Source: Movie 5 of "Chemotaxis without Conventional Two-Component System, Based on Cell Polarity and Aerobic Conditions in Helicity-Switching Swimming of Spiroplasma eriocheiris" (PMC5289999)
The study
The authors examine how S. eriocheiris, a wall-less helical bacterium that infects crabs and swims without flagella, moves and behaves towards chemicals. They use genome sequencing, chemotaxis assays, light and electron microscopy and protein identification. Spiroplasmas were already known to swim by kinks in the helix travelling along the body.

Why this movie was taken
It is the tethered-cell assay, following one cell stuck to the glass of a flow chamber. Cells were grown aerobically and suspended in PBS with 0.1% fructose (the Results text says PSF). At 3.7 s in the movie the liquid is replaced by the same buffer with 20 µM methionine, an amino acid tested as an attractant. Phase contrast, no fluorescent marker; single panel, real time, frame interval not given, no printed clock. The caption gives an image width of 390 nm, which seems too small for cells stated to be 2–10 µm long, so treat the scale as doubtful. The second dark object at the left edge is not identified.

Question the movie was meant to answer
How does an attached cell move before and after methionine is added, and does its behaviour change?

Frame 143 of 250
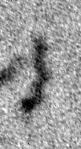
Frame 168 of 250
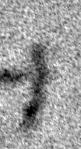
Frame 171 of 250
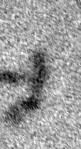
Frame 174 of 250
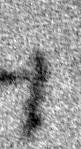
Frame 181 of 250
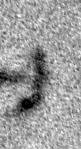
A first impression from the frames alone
The cell shuttles lengthwise through its hold twice, by roughly one zigzag period each time, only in the later part of the movie. Frames show the upper end at one level until about 130, out by about 150-157, back by about 172, out again by about 195, back by about 212. The lower limb loses and regains visible length while the mid-body bend stays at one level. By eye on the contact sheets, the stroke is slightly less than the spacing between successive same-side bends in the extended cell (frames 117, 250). Known: spiroplasmas swim by screw-like advance and can reverse. Inference: the hold is a fixed guide and the helix threads through it by about one turn, so a new bend takes the place of the old one. A preferred stroke of one turn would suggest positional registration with the adhesion site. The onset probably follows methionine, but the frame rate is unknown, and loosened adhesion or exchange flow could explain it.

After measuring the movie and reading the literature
Stuck corkscrew bacterium slides lengthwise through its hold
In one cell, a corkscrew-shaped bacterium stuck to glass appears to slide lengthwise past its sticking point and back, twice, by slightly less than one turn of its coil while its bends stay in place; the authors already reported and plotted the two to-and-fro movements as reversals.

Three tests this claim needs are missing: a surface mark to show rotation, a buffer-only exchange, and more tethered cells. What follows is one cell, two cycles.

Spiroplasma swims by passing helicity switches along its body, turning the helix like a screw. Here a cell is held to glass near its middle, and the first reader saw it shuttle lengthwise through the hold twice.

The movement is real. The upper end sits at row 50 for 125 frames, rises 19 px by about 150, returns by about 172, rises 19 px again by 195 and returns by 211. In both cycles the lower limb shortens as the upper lengthens, and total length stays at 91-97 px. Darkness shifts the same way. This favours body passing the hold over ends tipping out of focus, though not decisively. The lower limb also shortens alone at other times, and was already short just before the first cycle. Near the upper tip, darkness is about 10% higher in two of three rest windows than in two of three apex windows, far less than hiding half the limb would need.

The bends do not travel with the tip in any of the four strokes. This holds at the hold and in the limb just above it, where the best shift is 1-2 px against the 9 px or so expected of rigid sliding. So the body probably follows its own helical path; rotation itself is inferred. The stroke is 0.75-0.8 of the 24-26 px bend spacing. Two similar strokes do not show a preferred length, and one free cell in Movie 3 made runs from well under one pitch to about seven. At both apices the upper limb swings right for about 0.1 s; in the second, retraction has begun before the swing, so a trigger is untested.

The paper already has the main event: its caption says the cell reversed twice, and Figure 4G plots both humps. It does not describe the stationary bends or stroke length. The nearest other paper opened reports partly glass-bound synthetic cells whose free part rotates with reversals.

Onset follows the stated exchange by about half a second at the 30 frames/s implied by Figure 4F. A neighbour lies toward the hold at about 143-194, and adhesion may have loosened, so methionine cannot be credited. The printed scale also looks wrong: the 807 nm EM pitch makes the field about 2.6 um wide, not 390 nm.

Conclusion: an ordinary, already reported reversal with one modest, unreported geometric detail.

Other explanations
1. Both ends tilting about a fixed middle. About 12%. For: stationary bends near the hold do not exclude it; the lower limb does foreshorten at other times; per-row darkness near the upper tip is about 9-10% higher at two of three rest windows (1436-1459) than at 144-151 and 191-197 (about 1295-1324). Against: hiding about half the upper limb by tilt would need a far larger rise; the third rest window (171-177) is 1296 and 156-160 is 1490, so there is no consistent rest-apex difference; total upper darkness more than doubles with extension and is matched by lower loss. 
2. Rigid sliding without following the helix. About 8%. Against: 4 of 4 strokes in checks. For: glass could mould the shape in a flexible body. 
3. Elongation or unwinding of the upper limb. About 3%. Against: reciprocal shortening. 
4. Exchange flow or loosened adhesion. About 15% as a contributor. For: onset about 0.5-0.7 s after the stated 3.7 s at 30 frames/s. Against flow as driver: two full cycles with the hold unmoved. Loosening cannot be excluded. 
5. Contact with the neighbour. About 5% as driver. For: it is horizontal, toward the hold, at about 143-194, overlapping much of both cycles. Against: sliding starts at about 130, and reversals occur while it is still.

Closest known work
Nearest: PMC5289999 (source, opened): same cell and same two events, plotted and named reversals. Left as new: only the geometry (stationary bends, limb exchange, stroke of 0.75-0.8 pitch), in one cell. 
PMC9710875 (opened): syn3B cells with Spiroplasma genes, partly bound to glass, whose free part rotates with some reversals; similar held cell, but no lengthwise passage in the passages read. 
PMC8432965 (opened): Spiroplasma bodies rotate like a screw and reverse by reversing kink travel; the mechanism, in free cells. 
PMC7434897 (opened): Leptospira with one end in agar moves back and forth; different organism and motor. 
PMC9663586 (opened): Spiroplasma proteins give kinking helices in Mycoplasma; mechanism only. 
PMC6244147 and PMC13310574 (opened by keyword): nothing found on tethered cells. Shaevitz 2005 and Nakane 2020, cited in PMC8432965, were not opened.

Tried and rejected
Repeated or spliced frames: none. Tracing errors (e.g. frames 3, 14, 70, 231) and merging with the neighbour at about 110-118 gave false upper-end changes; medians and an independent trace were used. Rigid sliding: rejected at the hold and above it, with simulated shifts as control. Tilt: darkness tests mostly against, not decisive. Neighbour as driver: timing does not fit. Preferred one-turn stroke: not supported by Movie 3. Methionine dependence: no control exists.

